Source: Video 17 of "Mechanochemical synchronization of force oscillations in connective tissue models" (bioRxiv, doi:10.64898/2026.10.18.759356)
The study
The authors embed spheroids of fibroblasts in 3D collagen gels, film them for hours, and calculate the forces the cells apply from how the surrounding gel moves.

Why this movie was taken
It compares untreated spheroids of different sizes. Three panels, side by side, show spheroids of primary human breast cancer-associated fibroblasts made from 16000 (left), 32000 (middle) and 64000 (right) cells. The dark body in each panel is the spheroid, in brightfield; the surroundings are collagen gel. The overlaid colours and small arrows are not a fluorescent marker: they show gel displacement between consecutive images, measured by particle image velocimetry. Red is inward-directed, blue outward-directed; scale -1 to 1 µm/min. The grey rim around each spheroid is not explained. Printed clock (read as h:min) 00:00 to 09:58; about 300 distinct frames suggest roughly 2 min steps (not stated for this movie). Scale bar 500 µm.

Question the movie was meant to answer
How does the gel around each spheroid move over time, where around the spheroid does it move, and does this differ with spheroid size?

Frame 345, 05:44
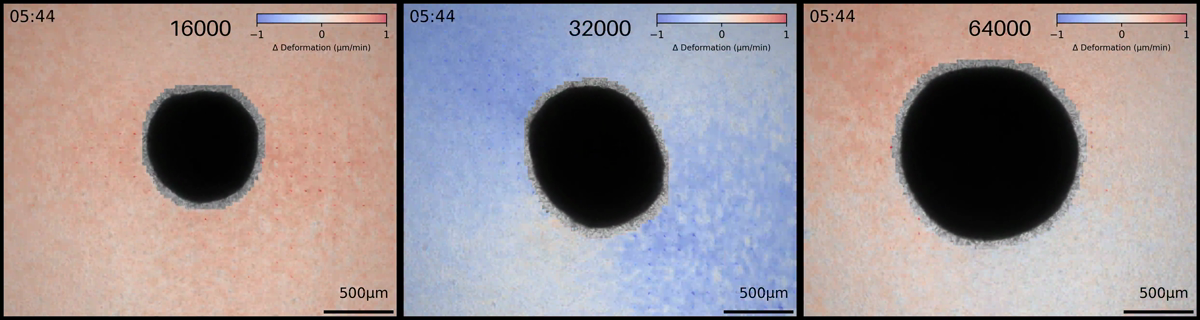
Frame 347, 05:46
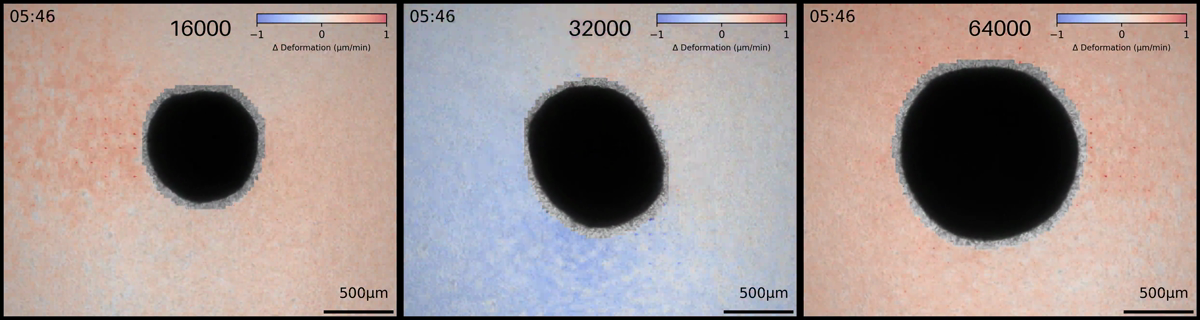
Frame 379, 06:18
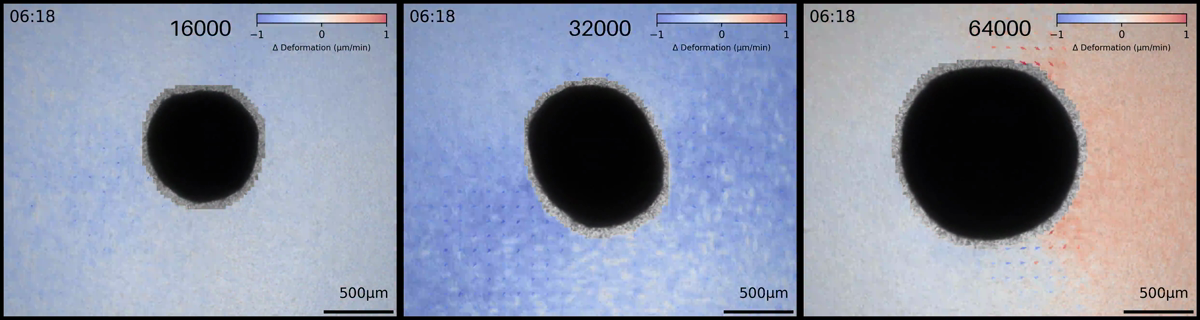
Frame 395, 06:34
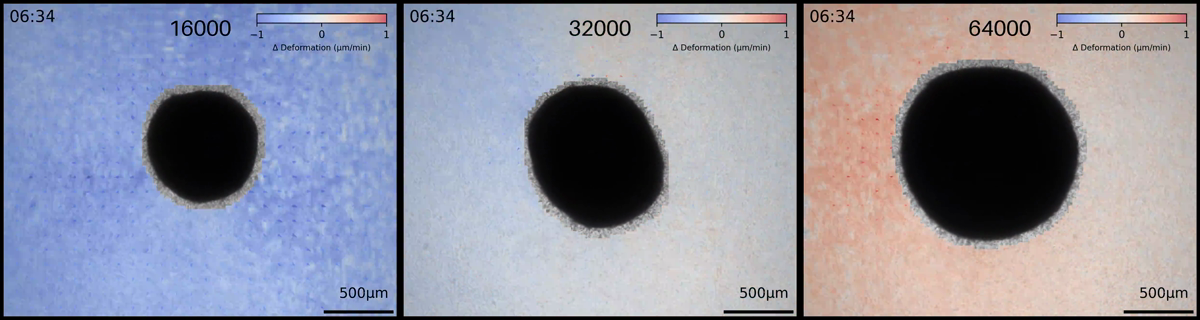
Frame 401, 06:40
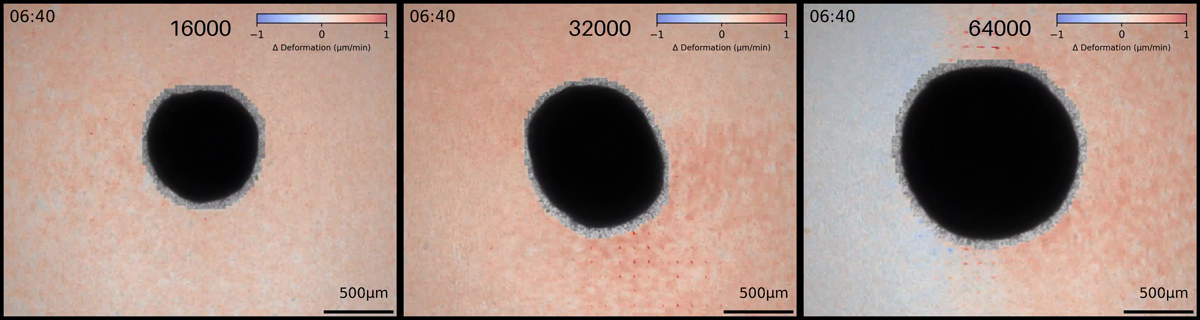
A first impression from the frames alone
Larger spheroids may pulse faster because a contraction wave can re-enter its own path, while the small one can only fire and rest. Seen: late intervals are about 21 min (16000), 12-13 min (32000) and 11 min (64000). The large spheroids show sides out of phase, while the small one releases almost as a whole. Inference: with the notes' early front speed of about 0.25 mm/min and circumferences of roughly 2.5, 3.1 and 4 mm, one circuit takes about 10, 12-13 and 16 min. That matches the 32000's interval and is the same order as the 64000's, but is half the 16000's. In excitable tissues, re-entry needs a path longer than refractory time multiplied by speed, and then runs faster than spontaneous firing. A critical-size effect would explain why bigger is faster. Against it: several 64000 waves look like two fronts leaving one site (01:04, 09:22), which suggests a pacemaker.

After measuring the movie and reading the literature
Bigger clusters' fast pulses are not circling waves
In one filmed clump of fibroblasts per size, the bigger clump pulses faster, but its pulses mostly spread from one side and end on the other; a wave that truly circles was seen only later, in one middle-sized and one small clump, where it replaced slower pulses.

The question is whether big fibroblast spheroids pulse faster because a contraction wave chases its own tail. Not testable here: anything off the equator, any perturbation, any replicate of size. I turned the colour overlay into signed radial motion by angle and minute, one spheroid per size.

The observation stands. Late intervals are 21, 13 and 11 min for 16000, 32000 and 64000 cells; the rim spans 15°, 54° and 99° of a cycle.

The explanation does not. Equatorial re-entry requires a phase that winds once round the rim. In frames 300-570 it winds in 0 of 270 frames in the 64000 and 5 of 270 in the 32000. Earliest and latest sectors lie at least 130° apart in 22 of 25 and 15 of 20 waves. This largely meets the finder's own refutation criterion; 3 and 5 waves do not fit it. The 16000's fronts are too fast to resolve. Late apparent speeds are 0.64-1.37 mm/min, not 0.25, and transit time does not predict the next interval.

The finder's instinct was not empty. At 09:38 the 32000 switches to a one-way circulating wave, winding -1 to the end of the movie, about two laps of 9 min after 12-13 min pulses. The 20-h brightfield movie, whose motion matches the overlay with r 0.85-0.93, is biased the same way in 9 of 9 hourly windows from 10 h, at 9.4-12 min, while the whole-spheroid mode collapses (282350 to 9584). In SI Video 18 a 16000 pulses every 20 min, then circles every 8 min: fronts tilt from about 18:05, winding registers from 18:18. Circumference over lap gives about 0.3 mm/min in both.

So in 2 spheroids circulation is a separate, faster rhythm, and one of them is the small size. That it is re-entry is inference, by likeness to cardiac-cell rings (PMC7070090). What causes the size trend is untested.

Against my reading: the 32000 interval falls from 26 to 14 min near frame 300 without winding, as a hidden rotor might cause; the 64000 shows an unexplained one-way bias from 14 h; the brightfield test barely sees the known 16000 rotor.

The paper plots interval against size as a smooth trend, fits pulses as two fronts from one origin, and reports the travelling-wave phase in a 16000. Left as new are the 32000 switch and the period and speed comparison. Decisive next steps: light-sheet calcium imaging across the switch, a rim cut during rotation, replicate sizes.

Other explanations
1. Re-entry causes 'bigger is faster' (the finding). For: 11 min is of the order of one 64000 circuit. Against: no sustained winding until 09:38; late apparent speeds 0.64-1.37 mm/min, not 0.25; a 16000 spheroid can rotate, so a floor between 16000 and 32000 is not fixed. About 7%.
2. Rotor hidden off the equator. For: the 26 to 14 min fall in the 32000 near frame 300. Against: 16000 and 64000 shorten gradually. Not excluded, about 17%.
3. Coupled oscillators with a frequency gradient, so the 'wave' is a phase lag. Not separable from a focal pacemaker here; about 30% for the visible circling too.
4. Artefact. Against: constant direction, robust to annulus and centre, also found in brightfield. About 3%.
5. Several initiation sites (authors). Possible: the leading side of the 64000 moves after about frame 530.

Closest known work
Nearest: the source preprint itself (read under its DOI; listed as PMC13738475, not opened by that id): same spheroids, size trend, two-front pulses and a travelling-wave phase in a 16000.
PMC7070090 (opened): heart-cell rings. Re-entrant waves beat faster than spontaneous beating (2.40 against 0.21 Hz) but travel slower (about 2 against 5.9 cm/s); rate falls with ring diameter; rings without re-entry show two waves that meet and annihilate. Same pattern; differs in being electrically excitable muscle, in seconds.
Openings only: PMC6004038, PMC4452796, PMC3762734 (cardiac re-entry; modelled fibroblasts). 
Left as new: the 09:38 switch of the 32000, and the period and speed comparison of pulsing against circling in 2 fibroblast spheroids. Searches covered only PMC titles and abstracts.

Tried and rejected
Late 64000 rhythm as rotation: no winding. Circuit time setting interval: no correlation. Floor size between 16000 and 32000: contradicted by the 16000 in SI Video 18. Frame duplication: none. First kymograph lacked the 64000's top sectors; redone. SI 14 winding map was noisy, with stripes about every 60 min taken for keyframes; replaced by spectra with those samples removed.
Measurements against my reading: (a) 3 of 25 and 5 of 20 waves lack opposite ends; (b) the 16000's fronts are unresolved; (c) the 32000 interval falls from 26 to 14 min near frame 300; (d) in SI 14 the known 16000 rotor is barely detected (10466 against 8370; +0.32 in one window), so absence there means nothing; (e) the 4000 control reaches -0.68 in one SI 14 window, so single windows are not evidence, only the 9 of 9 run; (f) the 64000 is biased one way in 5 of 5 windows from 14 h (0.17-0.75, 11-13 min), unresolved, though its whole-spheroid mode stays larger; (g) the 64000 has brief early winding (frames 27-31, 64-68, 103-116), read as single slow fronts; (h) winding in SI 18 has gaps: 49% of frames 170-235, 91% of 235-299; (i) SI 14 periods of the 32000 scatter 9.4-12 min, close to its earlier 12-13.

